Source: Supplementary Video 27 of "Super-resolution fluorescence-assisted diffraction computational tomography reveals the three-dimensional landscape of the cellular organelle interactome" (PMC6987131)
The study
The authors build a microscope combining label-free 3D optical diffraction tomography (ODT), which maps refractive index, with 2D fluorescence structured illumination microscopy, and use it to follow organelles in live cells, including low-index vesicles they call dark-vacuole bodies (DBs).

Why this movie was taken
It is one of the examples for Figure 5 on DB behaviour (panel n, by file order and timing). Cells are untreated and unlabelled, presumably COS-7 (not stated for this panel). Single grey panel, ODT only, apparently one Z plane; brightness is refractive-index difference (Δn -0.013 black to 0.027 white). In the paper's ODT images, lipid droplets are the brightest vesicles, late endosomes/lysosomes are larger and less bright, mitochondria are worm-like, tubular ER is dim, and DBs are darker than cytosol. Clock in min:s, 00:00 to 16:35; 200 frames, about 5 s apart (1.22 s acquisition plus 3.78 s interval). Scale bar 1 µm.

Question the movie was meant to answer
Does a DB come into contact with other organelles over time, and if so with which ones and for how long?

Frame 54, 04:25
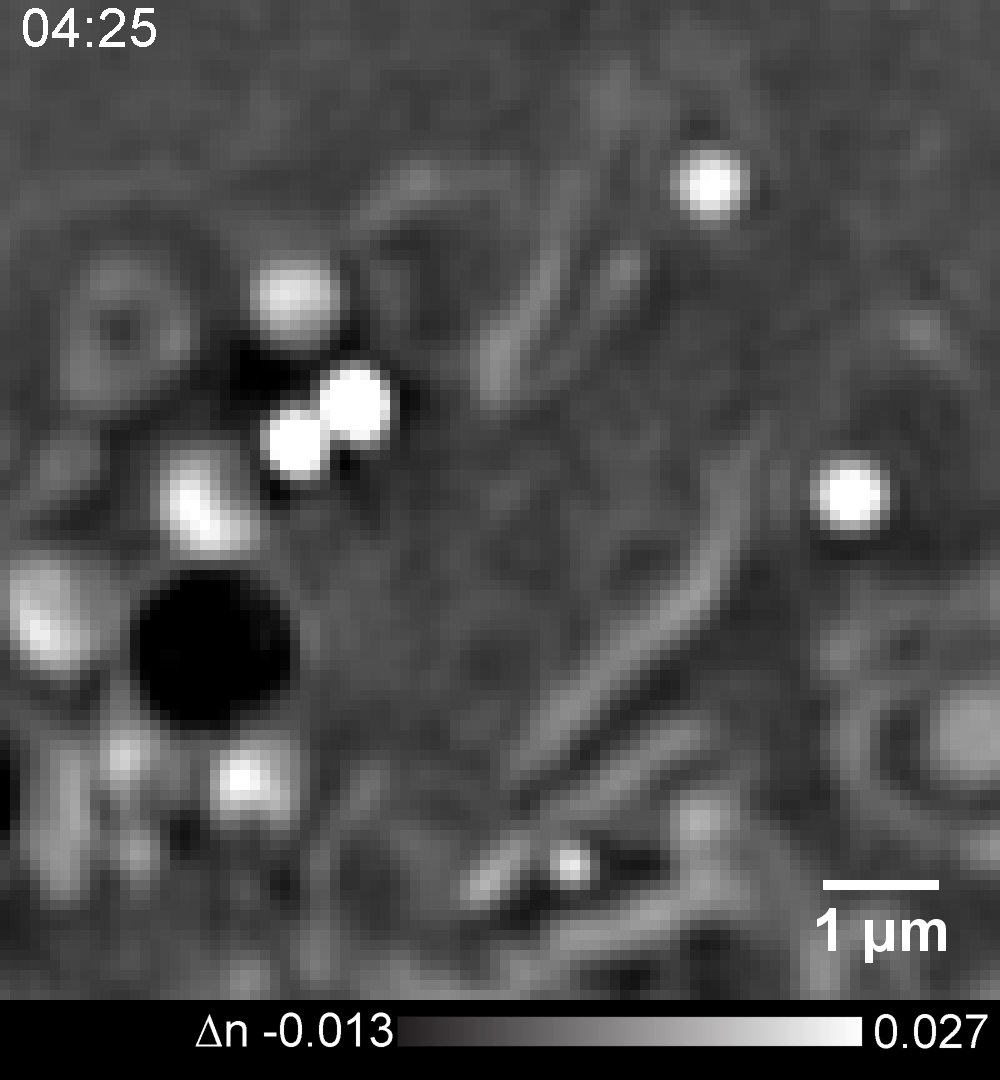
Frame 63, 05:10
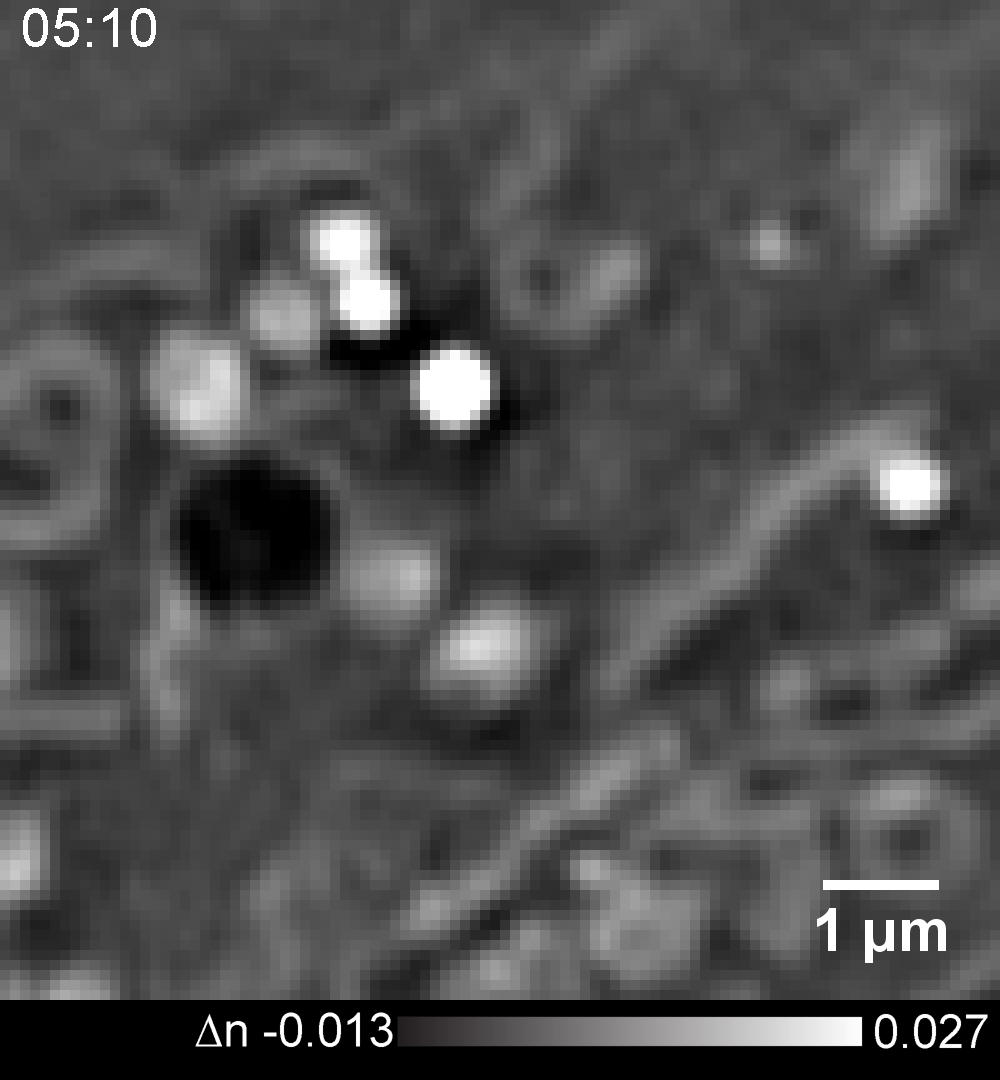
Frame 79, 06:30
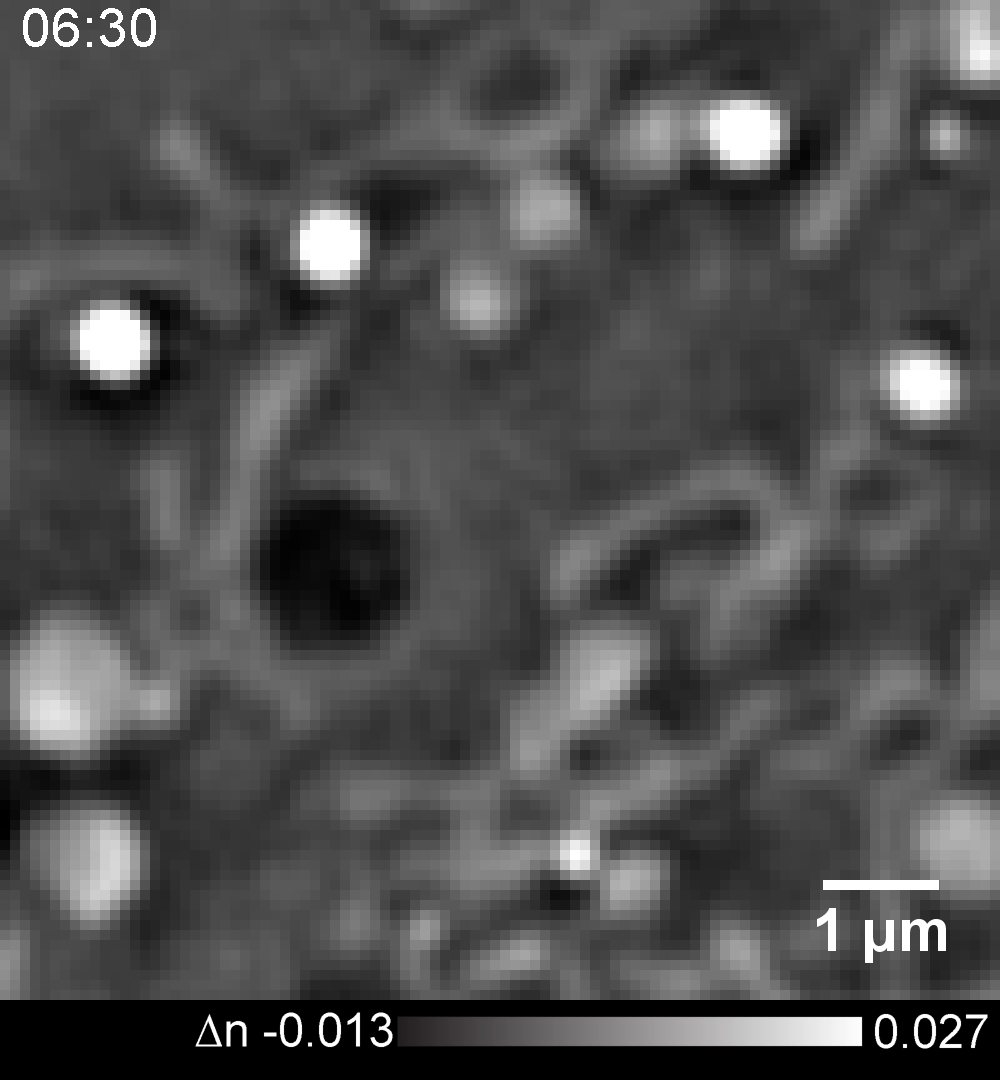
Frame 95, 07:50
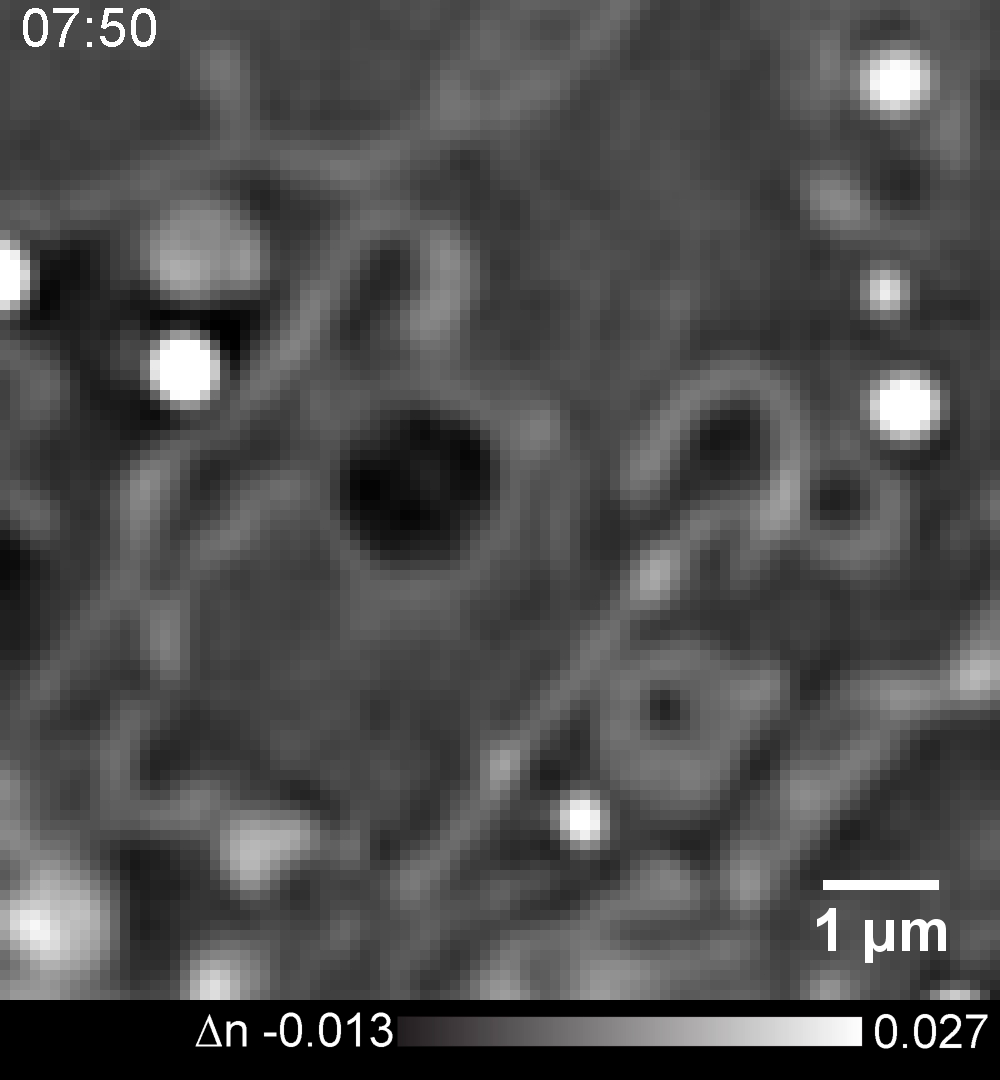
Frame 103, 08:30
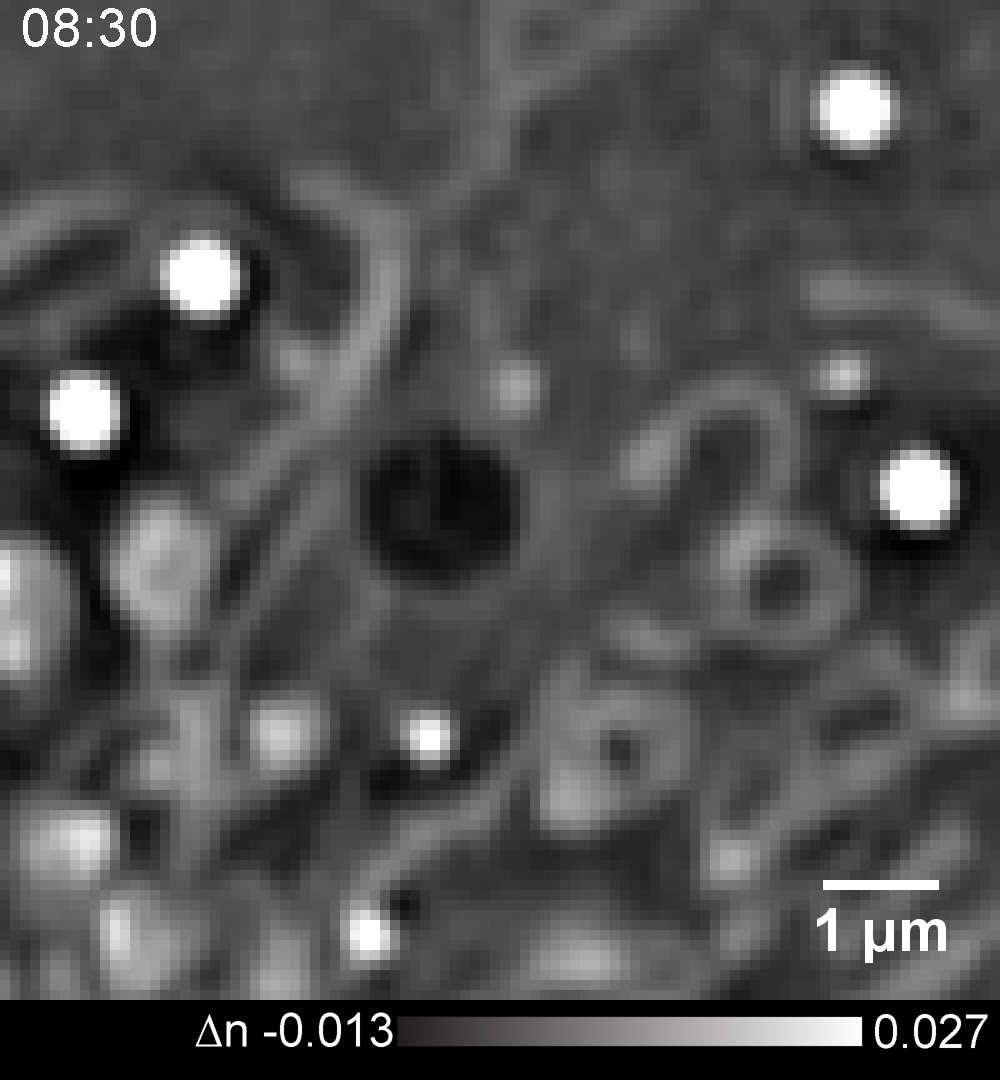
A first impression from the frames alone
DB darkness follows its position along the route rather than only elapsed time. Frames: the DB is near black low on its route, paler at 08:00-09:00 further up, dark again at 09:25-09:45 after it drops back, pale at 11:50-13:40, darker at the 14:10 return, and palest as it leaves at 16:05. Two reversals are hard to reconcile with steady dilution or filling. Inference: the DB rises or sinks relative to the plane, perhaps because the cell changes thickness along this axis, or its content or shape responds reversibly to location. Early values reach the bottom of the display scale, so the true early change is hidden.

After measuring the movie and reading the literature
One dark vesicle pales outward, re-darkens when pulled back
In one label-free movie, one dark fluid-like vesicle looks paler as it moves out along its route and clearly darker again once when it drops back, so steady filling alone does not explain it, but a single image plane cannot separate a real change of content from depth and neighbour effects of the microscope.

Two limits come first. The tests that would settle this, 3D minimum index, volume and cell height, cannot be run on one clipped plane. And the only other movie where a return trip could be measured did not show the effect (0 of 1).

Dark-vacuole bodies are fluid-filled vesicles with an index below that of cytosol. The source paper follows some as they form near the nucleus and fade toward the plasma membrane. The first reader noticed that in Video 27 one of them seems to fade according to where it is, not only how old it is.

For this one vesicle the pixels bear that out in part. I tracked it through 194 frames and measured its core. It sits at the black floor for the first four minutes, so early change is hidden. Later it pales toward the upper right, from about 10 grey near 2 µm along its route to 37 near 7 µm. Drawn back at 09:25-09:45, it returns almost to the floor (2.6), then pales again. With slow trends removed, core and position correlate at 0.65 with no lag, against a largest shifted null of 0.25. Fitted together, position carries the trend and time adds nothing measurable, though the two are strongly confounded. The second reversal, at 14:10, is weak: 1 of 2 stands.

Position is not the whole story. At the same place the core was 10.7 early and 2.6 later; at another it was 18 and then 24. In frames free of bright neighbours position hardly beats time. Bright droplets cast a dark ring in this reconstruction, and brightness around the vesicle predicts part of its darkness: about 6 grey more darkening at 09:25-09:45 than in frames 74-80. The position term survives this control, at 4.4 grey per µm.

In Video 20 a vesicle fades going out and comes back still pale, in 139 of 139 revisit pairs from that one vesicle. There, elapsed time wins. In Video 21 outward paling is visible by eye only.

My reading, an inference, is that the reversible part is mostly optical: depth relative to the plane, local thickness and neighbour sidelobes, in a reconstruction whose supplement admits a missing core and long axial spread. A slow true loss, as plotted in Fig. 5e, and late shrinkage from 1.38 to about 1.16 µm probably lie beneath it, though defocus could also shrink the disc. Nearly constant early diameter argues against simple slicing through a sphere, so a reversible change of content or shape stays possible, at about 10%.

The paper shows fading but, in what I read, does not discuss reversals; its own Fig. 5n frames include one. The lesson is a caution: darkness in one plane should not be read as vesicle maturation without 3D minimum and volume.

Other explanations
1. Steady filling or loss of contrast with time only. For: r 0.76 with time; Video 20 fades one way and stays pale at revisited places; paper Fig. 5d,e. Against here: about 16-grey re-darkening at 09:25-09:45; time coefficient near zero once S is included, though its interval is wide. As sole cause about 5%; as a slow contributor about 60% (late diameter decrease, frames 170-172 paler than 97-109).
2. Halo of neighbours alone. For: a check. Against: the S slope barely changes with the control; halo-only R2 is 0.04. Out-of-plane neighbours and clipped droplet peaks are not captured. As sole cause about 12%.
3. Real, reversible change of lumen index or of axial shape with location. For: position term survives the controls, diameter nearly constant early. Against: reversal within about a minute, no diameter gain that flattening at constant volume would give, no reversal in Video 20. About 13%.
4. Global focus drift, tracking or display artefact. Against: fixed display scale, DB-free background varies only 66-74 grey over the places visited, sharpness r 0.18. The planned donut-organelle focus control failed because its tracker jumped to a droplet, so focus drift is only weakly tested. About 5%.

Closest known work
Nearest: PMC6987131 (source, opened): DBs fade on the way to the plasma membrane (Fig. 5e) or into LE/LY (Fig. 5d), presented as time courses. Left as new: one uncommented reversal in one DB, with a position-against-time test, cause unresolved.
PMC10669708 (opened by keyword): ODT of vacuoles with density below cytoplasm and near the medium; no such position dependence in the passages read.
PMC9203271 (opened by keyword): macropinosomes shrink and concentrate lumen tracer, a one-way maturation that could underlie the slow component; no refractive index or position effect in the passages read.
PMC12864862 (search opening only, a lead): lysosome acidity depends on perinuclear or peripheral location; a different organelle and property.

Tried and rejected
Time-only model (rejected here by the strong reversal). Position-only model (rejected by same-place differences). Halo-only model (R2 0.04, though rings help). Global sharpness (r 0.18). Background drift at the DB's place (66-74 grey, S slope stays 4.35 with it). Donut-organelle focus control: tracker moved to a droplet, discarded. Automatic tracking in Videos 21 and 24: failed, numbers discarded. A script with a syntax error was redone. Search for missing-cone bias in ODT gave no directly usable paper.

